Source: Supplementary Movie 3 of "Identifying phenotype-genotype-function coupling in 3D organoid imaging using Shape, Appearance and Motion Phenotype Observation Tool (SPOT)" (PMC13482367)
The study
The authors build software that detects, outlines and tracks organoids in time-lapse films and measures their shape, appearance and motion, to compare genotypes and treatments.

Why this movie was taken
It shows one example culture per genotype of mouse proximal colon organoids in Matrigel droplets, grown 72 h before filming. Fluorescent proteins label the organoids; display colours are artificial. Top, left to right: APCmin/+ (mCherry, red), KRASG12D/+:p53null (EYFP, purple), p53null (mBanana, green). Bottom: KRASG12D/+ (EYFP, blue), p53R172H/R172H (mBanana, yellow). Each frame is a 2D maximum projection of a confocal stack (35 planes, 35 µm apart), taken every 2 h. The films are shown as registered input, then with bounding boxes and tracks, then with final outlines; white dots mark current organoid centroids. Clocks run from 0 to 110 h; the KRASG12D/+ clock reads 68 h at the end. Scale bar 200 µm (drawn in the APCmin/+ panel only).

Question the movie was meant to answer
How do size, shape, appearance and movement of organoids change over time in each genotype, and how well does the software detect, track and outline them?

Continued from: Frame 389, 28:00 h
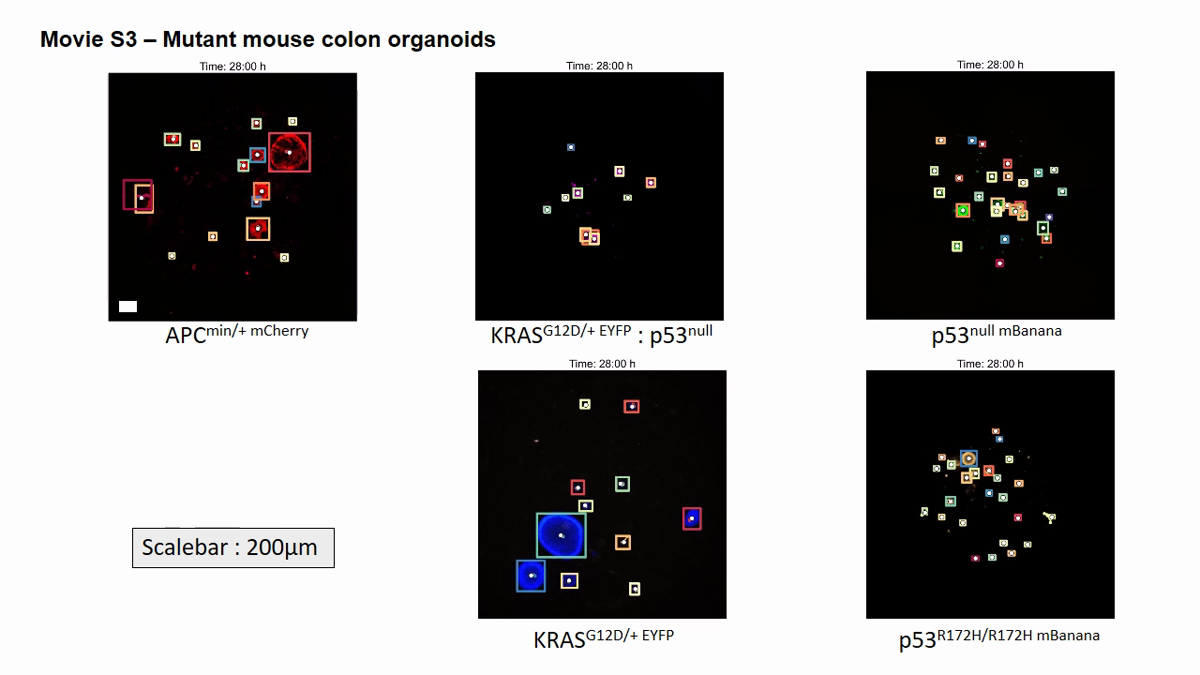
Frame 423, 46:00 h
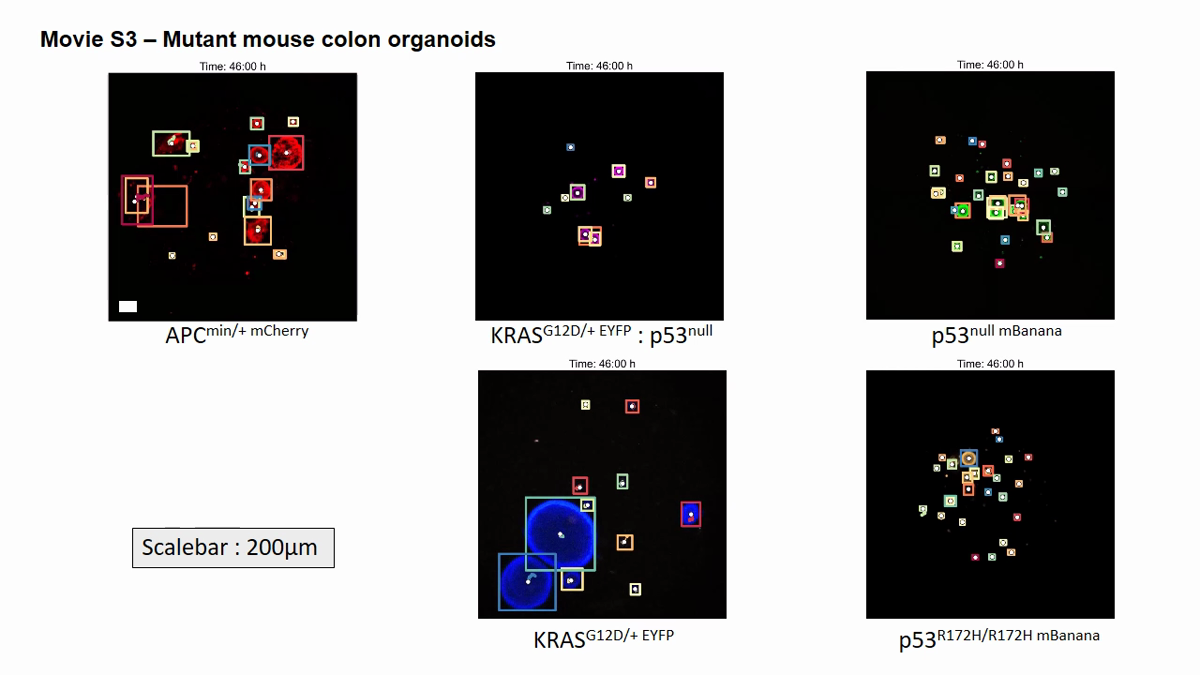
Two KRAS-G12D/+ cysts inflate side by side, each at its own pace. The largest widens about 1.5-fold at a nearly even rate, while the second widens about 1.7-fold and is still swelling quickly at 46 h. The second cyst expands mainly away from the first, shifting its centroid slightly outward as the two come into contact at about 42–46 h. This fits cysts pressing on each other and deforming Matrigel rather than active migration. Neither visibly slows at contact, so lumen filling probably continues in both.

The largest APCmin/+ cyst grows until about 36–38 h, then shrinks, mostly by 44 h, into a mottled mCherry body, probably through leakage and folding of its wall. The upper-left APCmin/+ organoid loses its compact shape and widens about 1.8-fold, tripling its area, steadily from about 30 h, probably by opening and spreading. The large new box beside the left-edge epithelium is mostly empty, so it is not evidence of growth.

Two KRAS-G12D/+:p53-null organoids and the central p53-null group widen about 1.4–1.7-fold; one isolated p53-R172H ring widens about 1.25-fold and the others change little.

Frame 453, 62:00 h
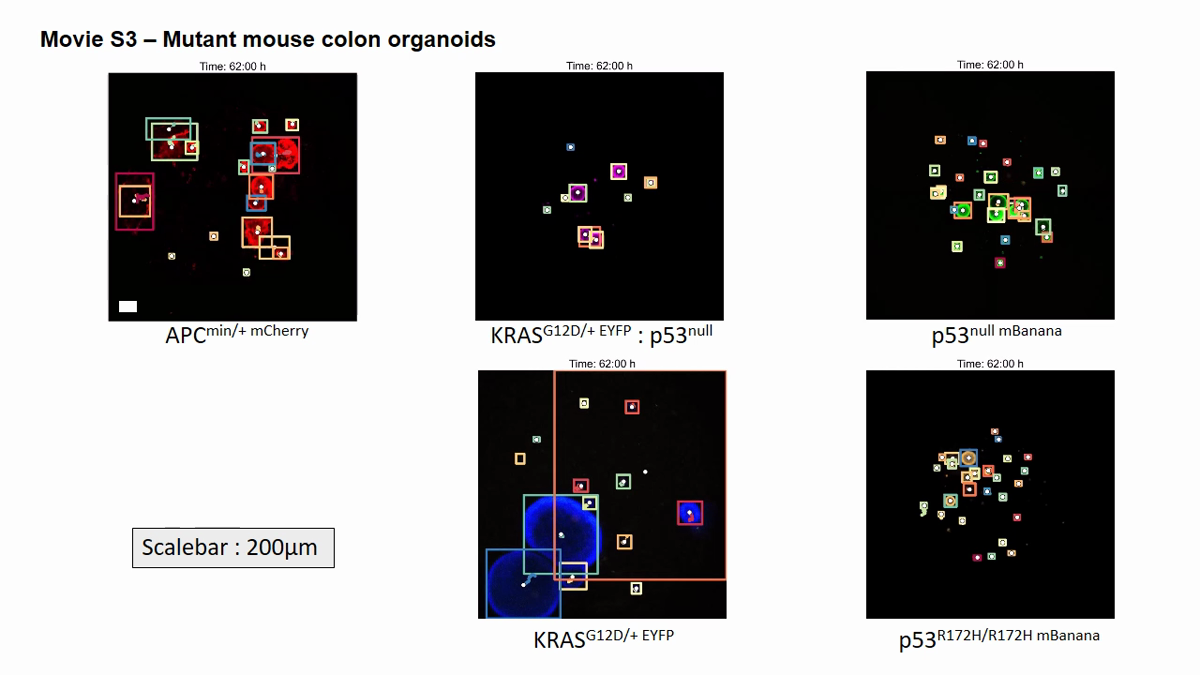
The second KRAS-G12D/+ cyst keeps inflating while its larger neighbour slows, so their widths draw close. The second widens about 1.4-fold, steadily, and its outer side reaches the edge of the imaged field; a roughly spherical cyst would nearly double its wall area. Its EYFP stays faint, consistent with stretched, thinned cells. The first widens by only about 10–15%, yet keeps its smooth outline, so its lumen probably remains sealed, with inflow balanced by wall tension, gel resistance or leakage. The isolated KRAS-G12D/+ organoid far from this pair also rounds up and widens, so swelling does not require contact. From about 46–50 h a dim EYFP fan emerges beside it and widens while the core stays compact, probably cells leaving and spreading. The huge new box covers mostly empty gel and is a false detection.

The collapsed APCmin/+ cyst folds into a smaller, uneven mCherry mass without reinflating, suggesting its wall did not reseal. The left-edge epithelium extends farther outward as a dim sheet. The two KRAS-G12D/+:p53-null cysts widen about 1.25–1.4-fold; one isolated p53-R172H ring grows about 1.2-fold and the rest barely change.

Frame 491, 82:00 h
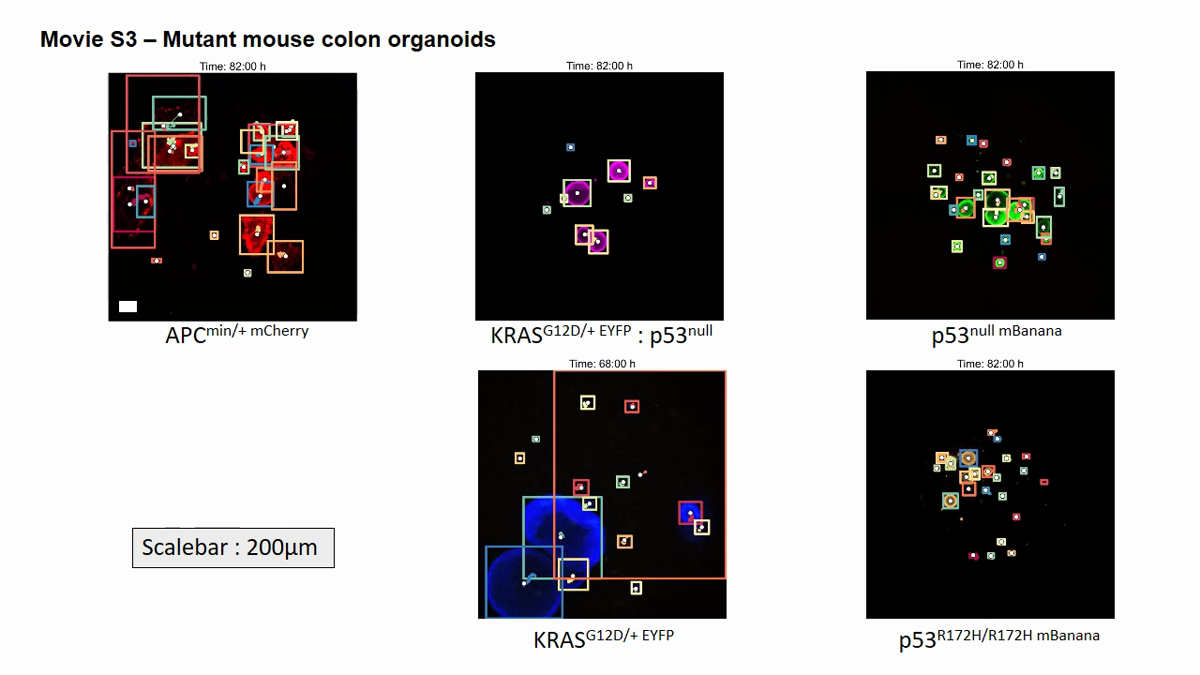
APCmin/+ epithelium keeps losing closed-cyst form and spreading. The lower organoid widens about 1.75-fold while its mCherry dims and becomes speckled, as expected if cells flatten and crawl outward. The left-edge and upper-left sheets extend toward each other and join; their multiplying, overlapping boxes divide spreading tissue rather than mark new organoids. In the central column, two inflated rings contract in turn into bright, compact masses, at about 66–72 and 72–76 h, probably through lumen leakage and wall folding, while a third just below is still an inflated ring at 82 h. Neighbours in the same gel therefore fail separately.

The two separate KRAS-G12D/+:p53-null cysts widen about 1.4–1.5-fold and stay round, so their enclosed volume roughly triples; one of the touching pair also swells. Central p53-null cysts widen about 1.3-fold, as does one isolated p53-R172H ring; most other p53-R172H organoids barely change.

The largest KRAS-G12D/+ cyst dents and folds between 62 and 68 h, where its clock stops. Its neighbour grows only about 5% then and lies opposite the thickest folds, which favours a leak or contraction over fresh compression. The dim EYFP fan beside the isolated KRAS-G12D/+ organoid keeps widening.

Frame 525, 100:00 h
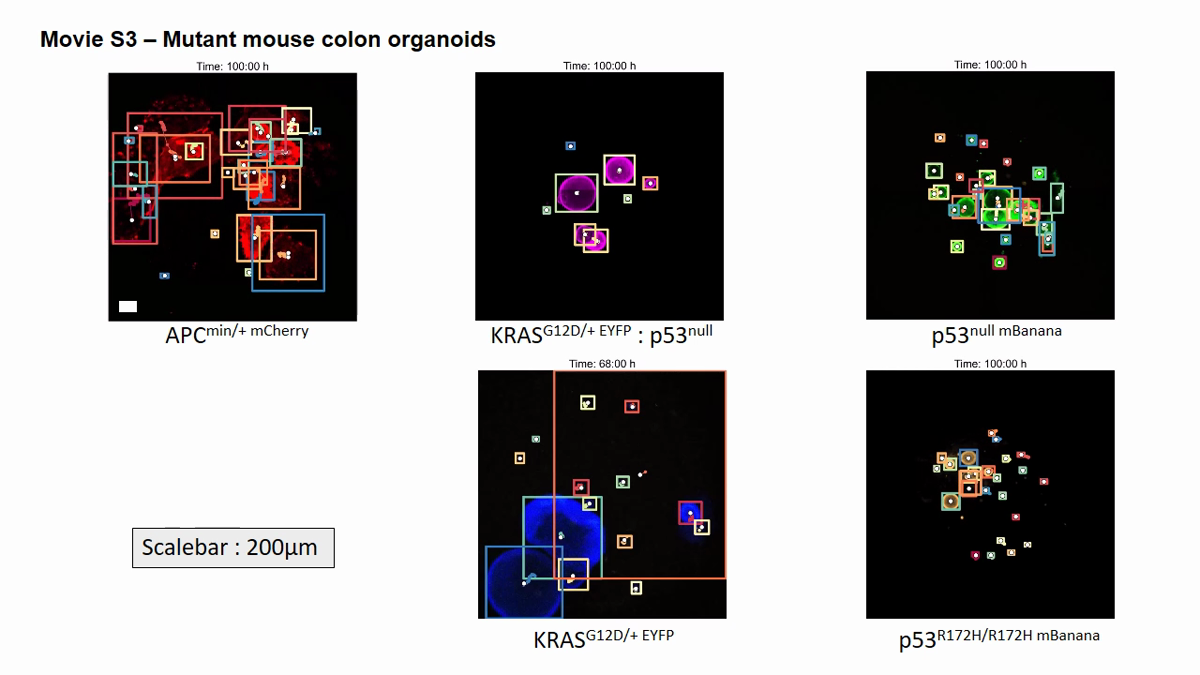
APCmin/+ epithelium spreads outward as a collective, not as whole organoids migrating. The lower sheet widens about 1.4-fold, doubling its area, while its centroid barely shifts, as expected if edge cells crawl in several directions and cells behind them flatten; its dim mCherry fits thinning. The upper-left sheet and the central column's dim skirt advance toward each other, mostly between 88 and 96 h, and meet through a narrow neck at about 96–98 h. The sheet's outer front lies beyond its box, so the box underestimates spreading. The last inflated ring low in the column folds at about 82–88 h, and the dense masses stay compact and bright inside their skirts, so collapsed tissue does not all spread at once. Beyond the old collapsed cyst, small dim bodies scatter outward, probably as detached cells or clusters.

The two separate KRAS-G12D/+:p53-null cysts stay round and widen about 1.4-fold, probably still sealed and pumping fluid inward. One of the touching pair shrinks abruptly between 86 and 88 h, then looks brighter and more compact, probably deflating. The central p53-null cysts grow modestly, sometimes within a shared box, which does not establish fusion, while one ring beside them crumples. One isolated p53-R172H ring widens about 1.25-fold; the others change little. The KRAS-G12D/+ clock remains stopped.

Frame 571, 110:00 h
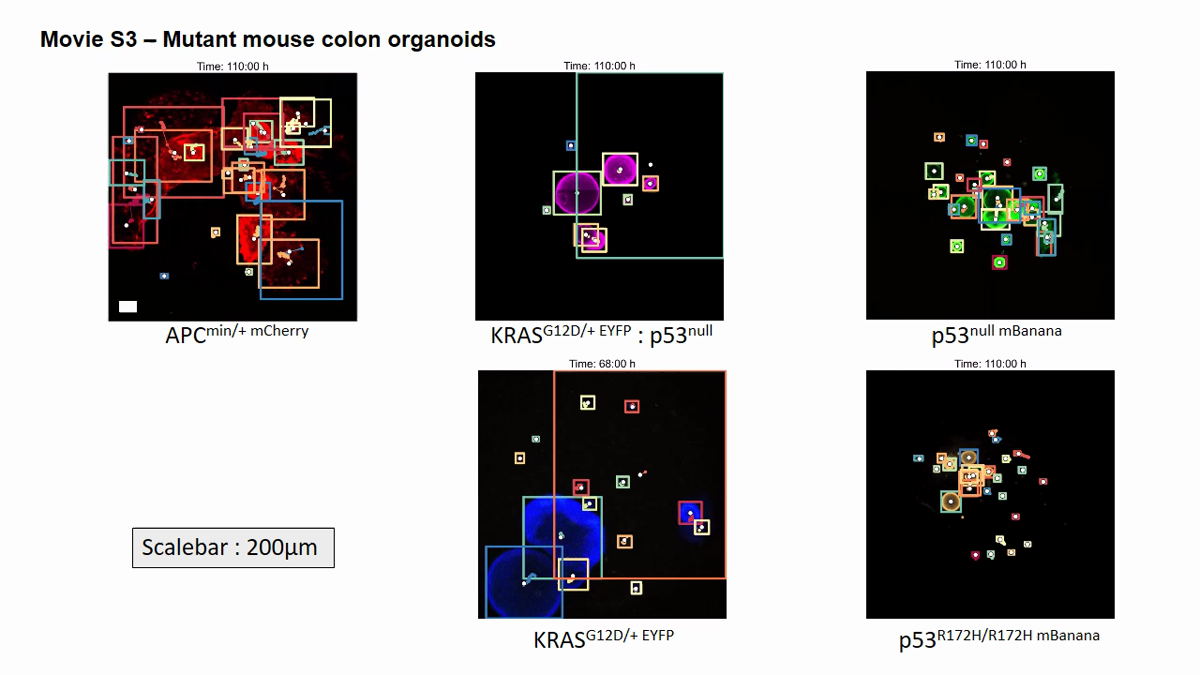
APCmin/+ epithelium keeps spreading as thin sheets, now mostly by broadening contacts and margins. The narrow neck joining the upper-left sheet to the central column's dim skirt widens into a broad band of faint mCherry, probably as cells crawl and flatten. The upper-right organoid has a dim fringe, but its box enlarges in one step, reflecting detection of faint tissue more than sudden growth. The lower sheet widens only about 1.1-fold, so its larger box overstates its growth. Dense masses stay compact, while the field of small bodies scattered beyond the old collapsed cyst keeps enlarging.

The two separate KRAS-G12D/+:p53-null cysts remain round and widen about 1.15-fold, adding diameter at about the same rate as in the previous 10 h, so nothing yet shows wall or gel resistance halting inflation. One of the touching pair becomes smaller and brighter, supporting deflation, while its partner expands against it. The huge new box is mostly empty gel, a false detection. One isolated p53-R172H ring still widens by about a tenth; other p53-null and p53-R172H organoids barely change.

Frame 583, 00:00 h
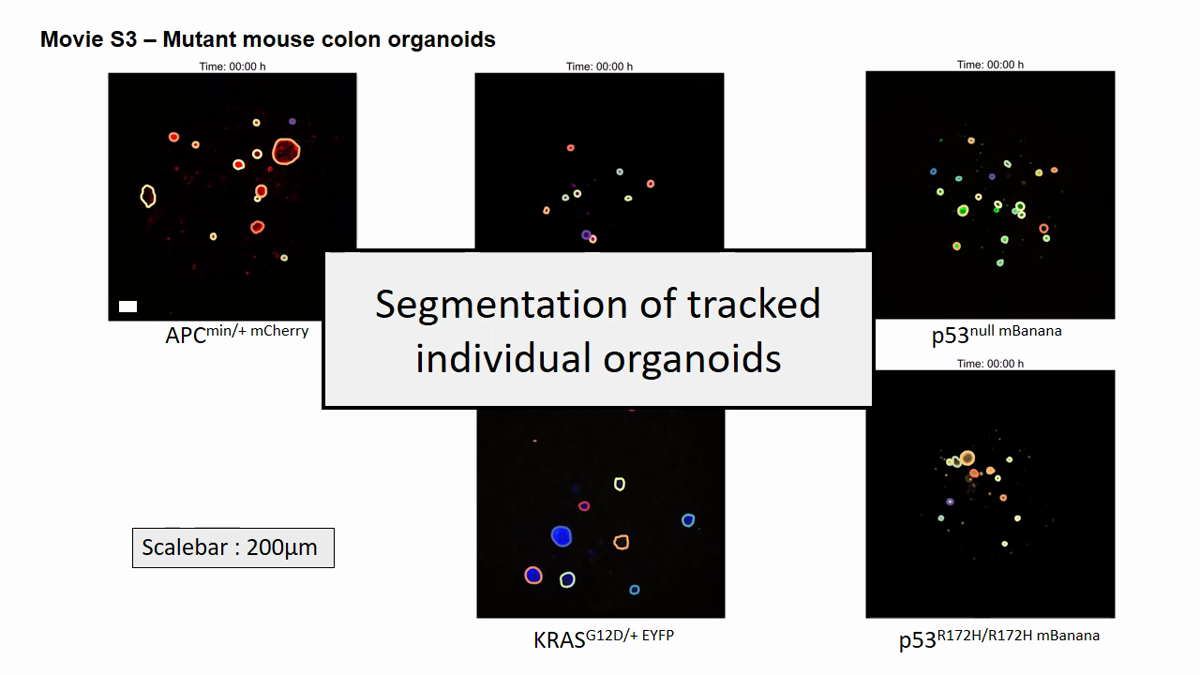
The organoids have not collapsed or reversed: the clock is back at 00:00 h and the same cultures replay, now with each body outlined. Most outlines are nearly circular, as expected when a cohesive epithelium rounds up under cell-cell tension, with or without a pressurised lumen. A rounded outline alone therefore does not show that a small organoid is hollow. The mostly rounded start supports the view that most later APCmin/+ sheets and folded masses arise during filming.

Two APCmin/+ bodies are exceptions. The faint left-edge one is already elongated and irregular, so it may have begun to flatten before filming, and the lower central one is already angular, as if its wall were unevenly stiff or anchored. The touching KRAS-G12D/+:p53-null pair has two abutting outlines, consistent with two separate epithelia. In KRAS-G12D/+, some outlines enclose very little EYFP while a dim body nearby has none, so the outlined set does not measure the living population. The title card also hides part of both KRAS cultures.

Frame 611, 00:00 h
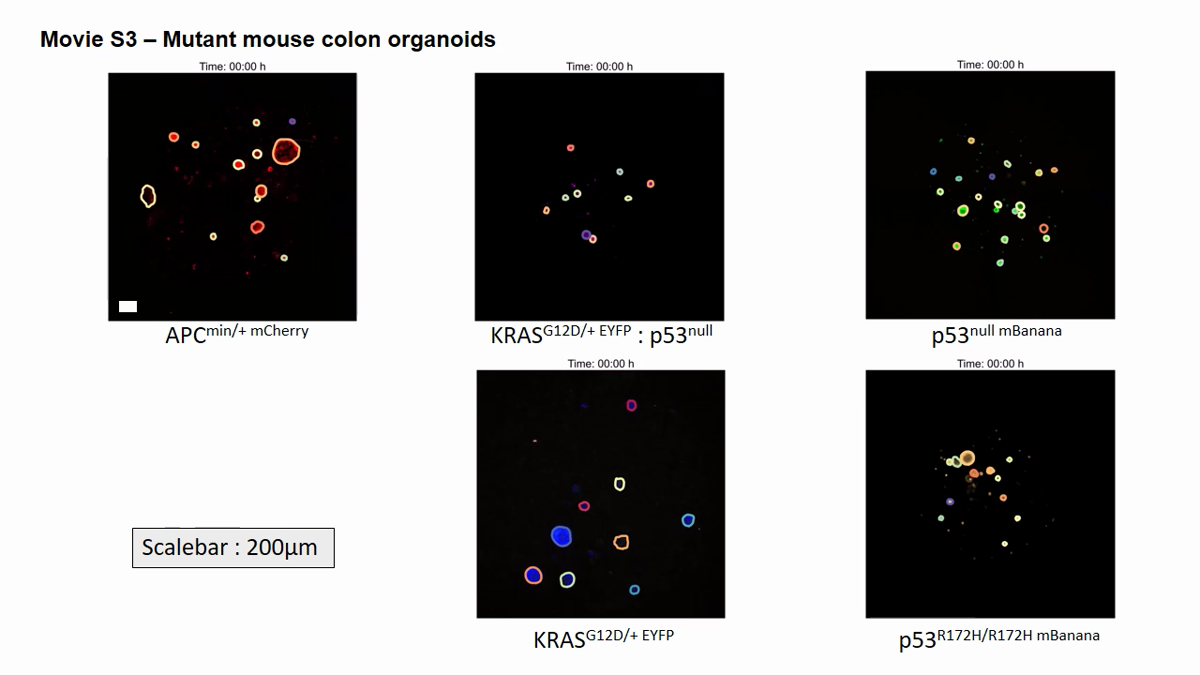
The organoids do not change here: every clock stays at 00:00 h, so this remains the starting state, 72 h after plating, and says nothing about growth, movement or death.

The rest of both KRAS cultures is now in view. In KRAS-G12D/+, one more small, dim organoid is outlined far from the two brightest ones, while a fainter body beside it has no outline. That body could be a small or weakly labelled organoid, one lying away from the best-imaged planes, or debris. In KRAS-G12D/+:p53-null, no outlined organoid lies beyond the touching pair, although the tracking boxes included a tiny body there. The outlined sets therefore favour the more distinct organoids and probably miss some small or dim ones, which matters because size at this stage poorly predicted which organoids later inflated.

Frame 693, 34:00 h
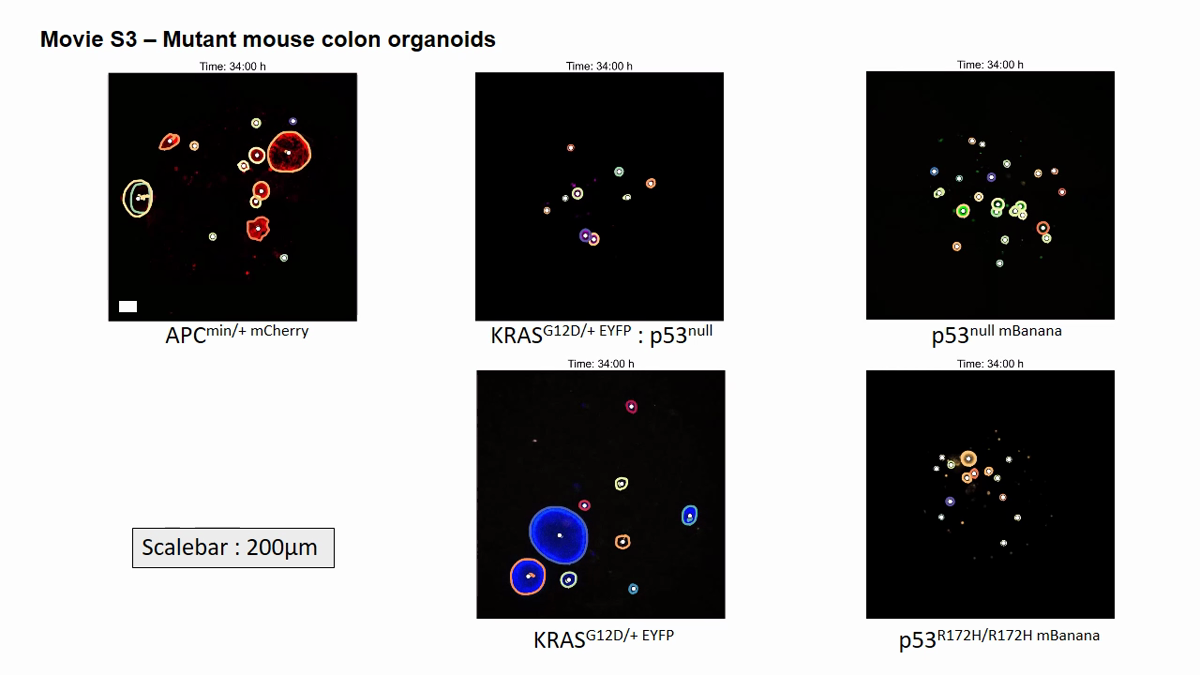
Two KRAS-G12D/+ cysts inflate on overlapping schedules, each around its own lumen. The largest widens about 2.7-fold, most steeply after 18 h, while its centroid barely moves. The second roughly doubles, steadily and a little faster late, while the first is still growing and before the pair touch. Each lumen therefore probably fills at its own pace. Smaller KRAS-G12D/+ organoids nearby widen much less, so the stimulus is probably not simply a shared medium; lumen sealing or ion and fluid transport may differ.

The largest APCmin/+ cyst widens about 1.6-fold and stays smooth, while the lower central organoid, angular from the start, pushes out a pointed protrusion by 8 h and keeps enlarging, as with cells reaching into the matrix or uneven wall growth. The left-edge epithelium broadens to about twice its width; its two nested outlines mark one spreading tissue, not two organoids.

The two largest-to-be KRAS-G12D/+:p53-null cysts and some central p53-null rings nearly double from a small start. One isolated p53-R172H ring widens about 1.5-fold, while the others barely change.

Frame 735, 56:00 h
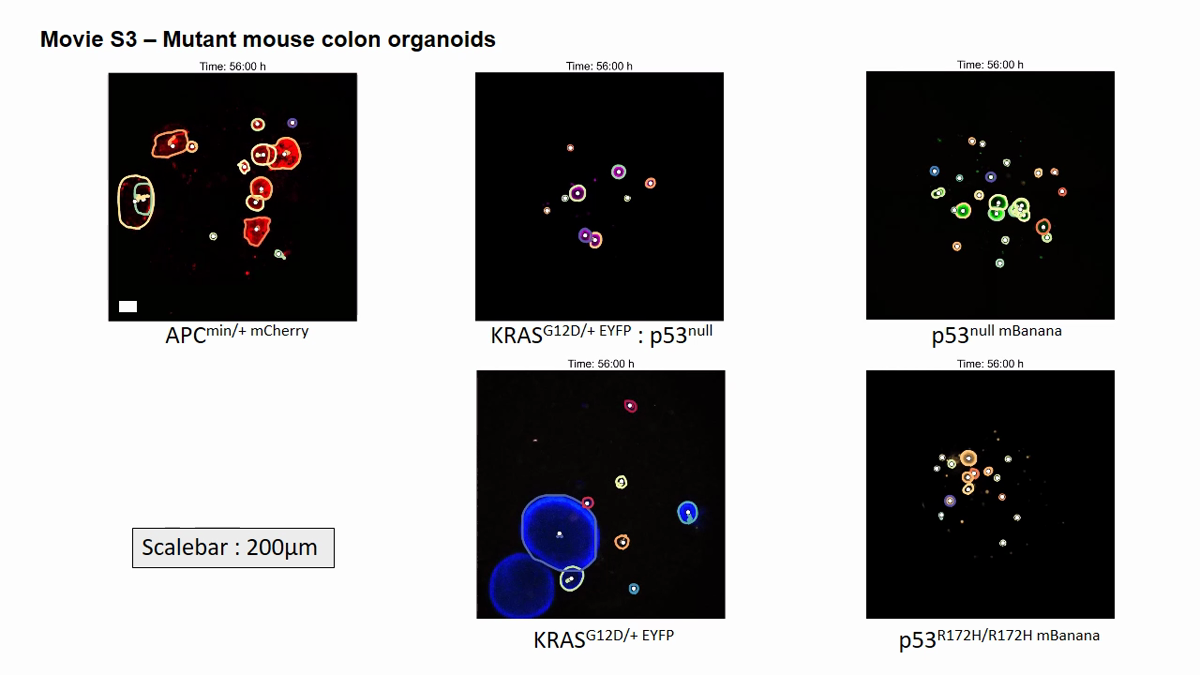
The second KRAS-G12D/+ cyst keeps inflating at a nearly constant pace, widening about 1.8-fold, so a roughly spherical lumen would gain about sixfold in volume. Its EYFP dims as it swells, as expected if the wall cells stretch and thin. Its outline vanishes by 48 h although the intact cyst remains visible, so this is lost detection, not death. The largest cyst widens about 1.4-fold and slows gradually, mostly after about 46 h. The pair meets at about 42–46 h without an abrupt change in either, so contact alone probably does not set their pace. A dim EYFP fan appears beside an isolated KRAS-G12D/+ organoid from about 46–50 h, probably cells spreading from it.

The largest APCmin/+ cyst shrinks rapidly between about 38 and 44 h, then stays small, favouring lumen leakage over gradual tissue loss. Upper-left and left-edge APCmin/+ tissue broadens into irregular patches, consistent with spreading.

Two separate KRAS-G12D/+:p53-null cysts widen about 1.6-fold, and central p53-null rings enlarge and crowd together. One isolated p53-R172H ring widens about 1.3-fold; the others barely change.

